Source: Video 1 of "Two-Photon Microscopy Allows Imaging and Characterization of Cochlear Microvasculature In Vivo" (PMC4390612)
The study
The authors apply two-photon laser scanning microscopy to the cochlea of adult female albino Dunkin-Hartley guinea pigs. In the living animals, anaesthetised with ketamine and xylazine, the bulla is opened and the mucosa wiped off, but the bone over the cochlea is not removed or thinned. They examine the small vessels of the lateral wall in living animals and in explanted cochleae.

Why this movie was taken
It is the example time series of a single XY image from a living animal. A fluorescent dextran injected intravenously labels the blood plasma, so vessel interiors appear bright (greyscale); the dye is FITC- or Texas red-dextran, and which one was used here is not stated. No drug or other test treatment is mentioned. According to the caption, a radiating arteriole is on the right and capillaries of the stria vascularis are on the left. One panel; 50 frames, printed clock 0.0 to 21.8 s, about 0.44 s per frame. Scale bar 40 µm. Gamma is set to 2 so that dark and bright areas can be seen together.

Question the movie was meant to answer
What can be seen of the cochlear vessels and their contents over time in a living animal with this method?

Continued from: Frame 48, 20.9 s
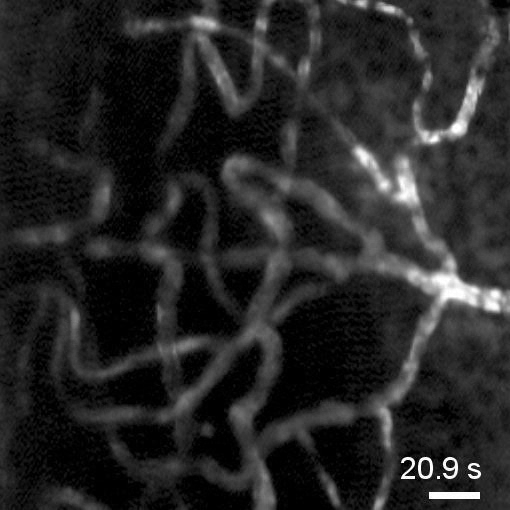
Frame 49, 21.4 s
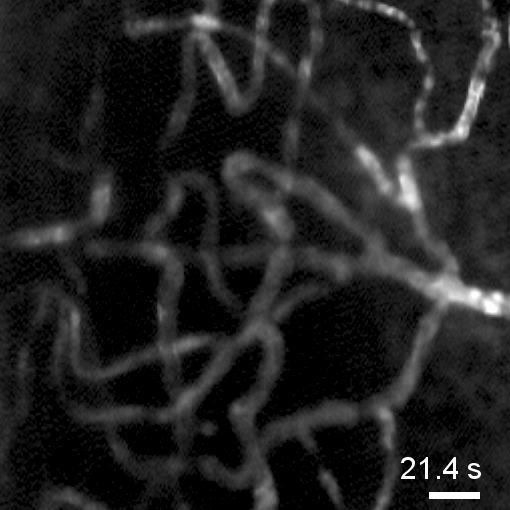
The whole field is now in the displaced position, and the arteriole side dims because it has caught up with the movement already recorded in the stria. The strial end of the junction, the side branch and the link toward the lower stria dim and lose their grain together, and the tissue haze darkens too, so depth explains this better than a fall in plasma or flow. The ligament vessel has shifted about 3 µm, while the strial loop, which moved during the previous scan, stays near its new place. The tissue has not sprung back, as it did after 4.0 and 12.0 s, but holds its position, as after 5.3 and 14.2 s.

The outer trunk keeps separate bright spots, but they sit in much the same places as before, so geometry probably contributes as well as red cells. A far-strial capillary fills with a bright stretch, probably plasma, which the general dimming cannot explain. The faint bridge between the ligament vessel's cross-segment and the side branch reappears, as in the earlier displaced phases, suggesting one continuous supply from the arteriole, although overlap is possible.

In the thin lower branch the dim gap is again clear, through red cells or focus. Calibres hold, with no evident leak.

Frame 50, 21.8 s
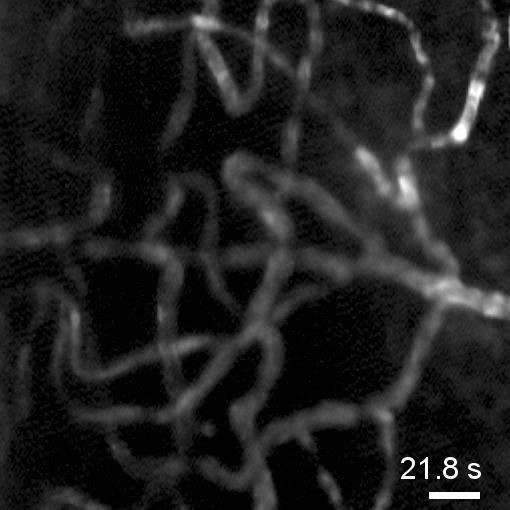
Blood keeps moving through the ligament-side vessel by the arteriole as the recording ends. Dextran concentrates into a compact, very bright patch at the vessel's bend, while the adjoining cross-segment dims to one short bright stretch. The arteriolar trunk loses its brightest spots at the same time, so plasma passing between red-cell groups explains the bend better than focus does. Direction stays open in this vessel. The faint bridge to the side branch dims but remains traceable, which keeps a shared supply possible. The bright stretch in the upper side branch holds its place and shape, so vessel geometry probably contributes there.

The smoother trunk and softer strial capillaries show that the tissue is still displaced and somewhat out of focus, and the far-strial bright stretches fade, probably as plasma passes on. The stria-facing end of the oblique ligament limb is now at about a fifth of its early brightness relative to the rest of the limb, the one lasting local loss of dextran signal in the field. Elsewhere, calibres hold to the end, with no evident leak or sustained loss of perfusion.

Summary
The lateral wall's radiating arterioles feed capillary beds in the spiral ligament and the stria vascularis, whose ion-pumping epithelium sustains the endocochlear potential. Here dextran-labelled plasma fills a branching arteriolar trunk and a looping strial mesh throughout the 21.8 s recording. Blood keeps moving, and plasma can sometimes be followed. From 10.7 to 12.9 s a bright bolus enters the strial loop from the arteriolar side, probably crosses a short bridge between its limbs, runs down the limb below and appears to divide into two capillaries, at roughly 120–190 µm/s. In a curved lower capillary, plasma patches travel at about 50–65 µm/s (6.7–7.1 and 9.3–10.2 s). Much of the beading elsewhere keeps its place and probably reflects vessel geometry.

Tissue movement is superimposed. Brief jolts of 4–6 µm (about 3.1, 4.2, 5.4, 12.2, 13.0, 13.5, 14.2 and 21.1 s) shift and dim whatever is being scanned. A 1 µm ripple every 1.1 s suggests breathing, and brighter and dimmer positions alternate on a slower cycle of about 9 s, of unknown cause. No clear constriction or new leakage appears, although small calibre changes would be missed. One short stretch of a ligament limb loses most of its dextran signal between about 5 and 19 s.

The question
The movie answers this largely. Arteriolar branches, narrow ligament vessels and strial capillaries are seen through intact bone in a living animal, with a stable layout. Their contents change, and in slower strial capillaries the 0.44 s scans are enough to read direction and approximate speed from plasma stretches, at or somewhat above the 30–100 µm/s reported for the guinea pig stria [PMC7806478]. Single red cells are not tracked; they are inferred from excluded dextran. In the arteriole and ligament vessels the pattern is replaced between scans, so speed and direction there remain unresolved.

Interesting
1. The stria-facing end of the oblique ligament limb beside the arteriolar side branch fades to about a fifth of its early brightness relative to the rest of the limb, and does not recover when focus returns. Red cells slowly replacing a plasma pocket, or that segment leaving the plane, would fit; its outline does not narrow, so constriction is not supported. I am confident of the loss, not of its cause. A fast z-stack with labelled red cells would decide.

2. The stria and arteriole seem to move separately at 4.0, 12.0 and 20.9 s, but the displacement depends on when each part was scanned, so one shared movement explains it. The 1.1 s ripple lies in the breathing range reported under ketamine–xylazine and far below heart rate [PMC5033476]. Confidence in breathing is moderate; the cause of the 9 s cycle is open. Recording respiration and ECG with the images would test both.

3. An isolated spot about 10 µm wide persists beside the lower strial capillaries in every scan and dims and brightens with the focus of the tissue. It is probably a vessel crossing the plane, but could be a perivascular macrophage that took up dextran. Confidence is low. A z-stack, then macrophage immunostaining of the explant, would decide.

